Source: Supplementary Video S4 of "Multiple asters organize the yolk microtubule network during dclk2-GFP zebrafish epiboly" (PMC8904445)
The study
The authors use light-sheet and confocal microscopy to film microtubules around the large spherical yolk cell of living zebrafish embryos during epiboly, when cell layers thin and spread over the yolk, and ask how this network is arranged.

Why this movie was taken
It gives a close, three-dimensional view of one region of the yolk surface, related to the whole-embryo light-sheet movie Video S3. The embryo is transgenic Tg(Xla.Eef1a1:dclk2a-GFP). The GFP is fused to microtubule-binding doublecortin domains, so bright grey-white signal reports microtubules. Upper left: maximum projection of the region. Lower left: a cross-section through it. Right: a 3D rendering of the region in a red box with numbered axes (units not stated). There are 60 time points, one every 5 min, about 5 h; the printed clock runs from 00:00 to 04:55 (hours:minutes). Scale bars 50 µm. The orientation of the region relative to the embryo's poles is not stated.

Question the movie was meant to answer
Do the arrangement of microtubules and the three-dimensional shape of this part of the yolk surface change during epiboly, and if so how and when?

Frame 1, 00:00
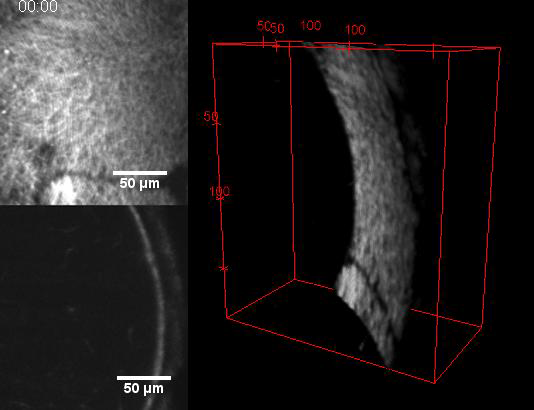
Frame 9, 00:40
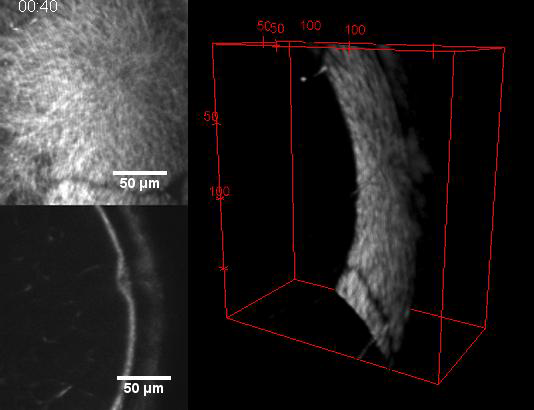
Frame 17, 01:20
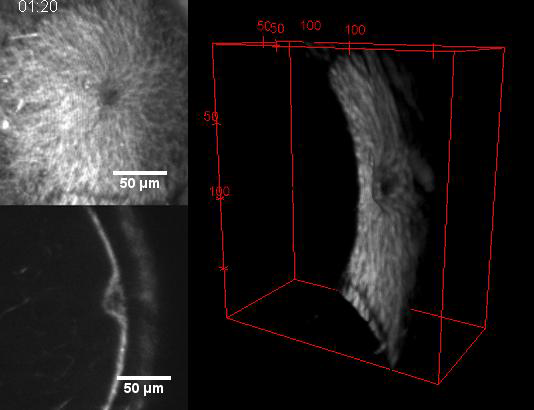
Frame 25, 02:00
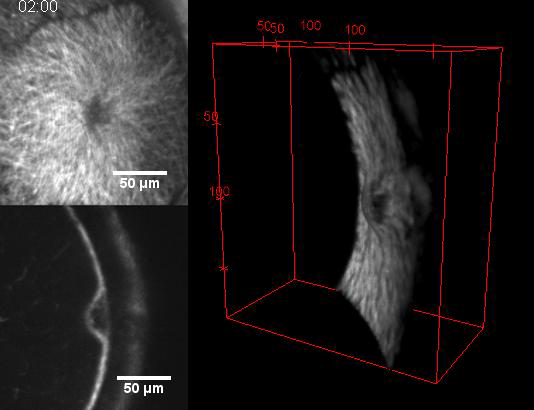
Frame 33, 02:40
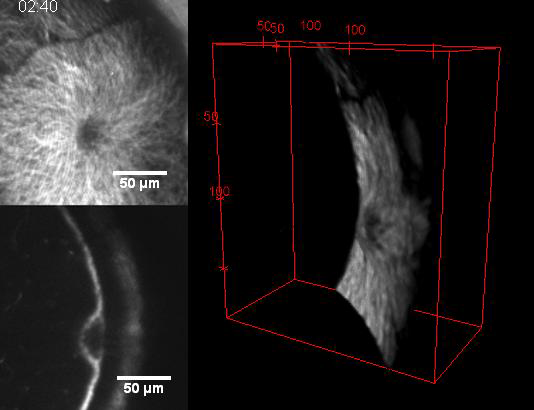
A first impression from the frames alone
An aster and an inward pocket emerge at one site from a nearly undirected mesh. Frames show the smooth shell thickening by about 00:15, kinking by 00:40 and splitting by 01:20, while filaments come to point at the same site. No labelled organising body is visible there beforehand; the centre appears as a dim spot. Inference: this could be a self-organised, hollow aster coupled to a gathering of yolk-cell cytoplasm, with positive feedback between a thickened cytoplasm and microtubule sorting. The doublecortin-domain reporter could itself promote it.

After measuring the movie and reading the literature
Yolk starburst and inward dent form together
In one tagged zebrafish embryo, a starburst of microtubules and an inward swelling of the yolk's thin surface layer grow at the same travelling spot, which the source paper already reports and attributes to excess of the tagged protein.

The zebrafish yolk is wrapped by a thin cytoplasmic layer carrying microtubules. The first reader saw an aster and an inward pocket arise at one site from a nearly undirected mesh, and proposed a self-organised, hollow aster that the reporter might promote.

What could not be tested comes first. No opened movie shows depth at another forming aster, so joint growth rests on 1 aster in 1 embryo. No unlabelled live movie exists, and no motor, actin or cytoplasm marker was imaged at a forming aster. Feedback between cytoplasm and microtubules is therefore untested.

The joint growth itself is seen. The thickest shell point rises, unevenly, from 7.2 µm at 00:00 to 20.0 at 01:20, while the median shell stays near 5.5-6. With equal searches at the site and elsewhere, thickness stands out in all 14 frames from frame 4, and radial order in all 9 frames from frame 9. Order also ranked first at the site in frames 1, 4, 5 and 6, so I do not claim that thickening leads.

Two details need correction. The site is not fixed: the bump moves 47 px in frames 1-17 against 19-23 px for the mesh. The pocket is dim, not empty.

Whether the mesh was already organised is less certain than I first wrote. S4 frame 9 matches S3 frame 57, and S3 shows by eye a domain border and a streak from the blastoderm side about two hours before S4 starts. But radial order in S3 found no focus at the future site; that measure was also weak at frame 57, when the aster was forming. S5 also goes against a simple convergence story: its centre dims while order does not rise.

The paper already reports the event: domains with bundles, asters emerging from them, a dense circle that dims, and a membrane depression. Fig. S5 shows this movie's own time points, flat surface to half-sphere. It also answers the reader's proposed controls: 0 of 15 stained wild-type embryos had asters, overexpression or Taxol induces them, and asters lack DAPI signal but contain EB3 and gamma-tubulin. The authors call it an overexpression phenotype. The nearest other paper opened shows acentrosomal asters from a uniform network in oocytes with the same reporter.

My conclusion: a reporter-associated, non-centrosomal aster maturing within a bounded domain, about 85% likely as a description. The cause is the paper's evidence, not this movie's. Only an unproven order of events in one aster remains new, so interest is low.

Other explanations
1. De novo self-organisation from an unordered mesh (the reader's form): about 15%. For: little radial order in frames 1-8, no ordered focus found in S3 beforehand, disordered dense centre in S5. Against: earlier domain border and streak in S3, paper's description of asters emerging from bundles, travelling site. This concerns pre-organisation; self-organisation within a domain is not excluded. 
2. Thickening comes first and seeds the aster (an order of events, compatible with the best explanation): about 25%. For: thickness z 3.9 or more from frame 4, sustained order z above 3 from frame 9. Against: order also ranks first at the site in frames 1, 4, 5 and 6, and z is 3.8 at frame 6; the measures differ in sensitivity; N = 1. 
3. Nucleus or centrosome: about 3%. No DAPI in 60% epiboly asters; not tested here before formation. 
4. Debris: about 2%. Specks near row 64 barely move in frames 2-6 while the bump moves about 20 px. 
5. Drift, tilt or section choice: under 5%. The section is the plane of maximum aster depth, which may overstate depth; the projection shows the aster independently. 
6. Empty pocket: about 5%. Interior is dim but labelled; the paper calls it filled with bundles (Fig. 3I).

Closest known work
PMC8904445 (source, opened): same movie, aster, pocket and reporter explanation. What is left: only the time course of thickness against order, N = 1. 
PMC10284390 (nearest other paper, opened): same reporter in zebrafish oocytes; a uniform network turns into acentrosomal asters, with a proposed rise in motor-to-microtubule ratio. Differs in stage, in many fusing bulk foci, and no yolk-surface pocket in passages read. 
PMC12132318 (opened): bundled yolk microtubules in dchs mutants; no asters in passages returned. 
PMC12516129 (abstract only): centrosome-independent asters in Xenopus extract. 
PMC5207775 (abstract only): model of large aster growth by autocatalytic nucleation.

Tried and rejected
Two thickness scripts failed on ridge tracking and were replaced; width is unreliable late, near the scale bar and panel edge. The first lead-lag null gave the site more search positions than the background; repeated with equal searches. 
Against my reading: S3 radial order showed no focus at the future site, and even at S3 frame 57 the peak had z only 2.3, so that measure may be too weak there to exclude one. S5 outer-ring order fell from 0.165 to about 0.08 while centre/surround brightness fell from 0.91 to 0.49; its tracked centre was noisy. Thickness was not above background in frame 3 and dipped in frames 13-14. Debris as seed rejected by motion.

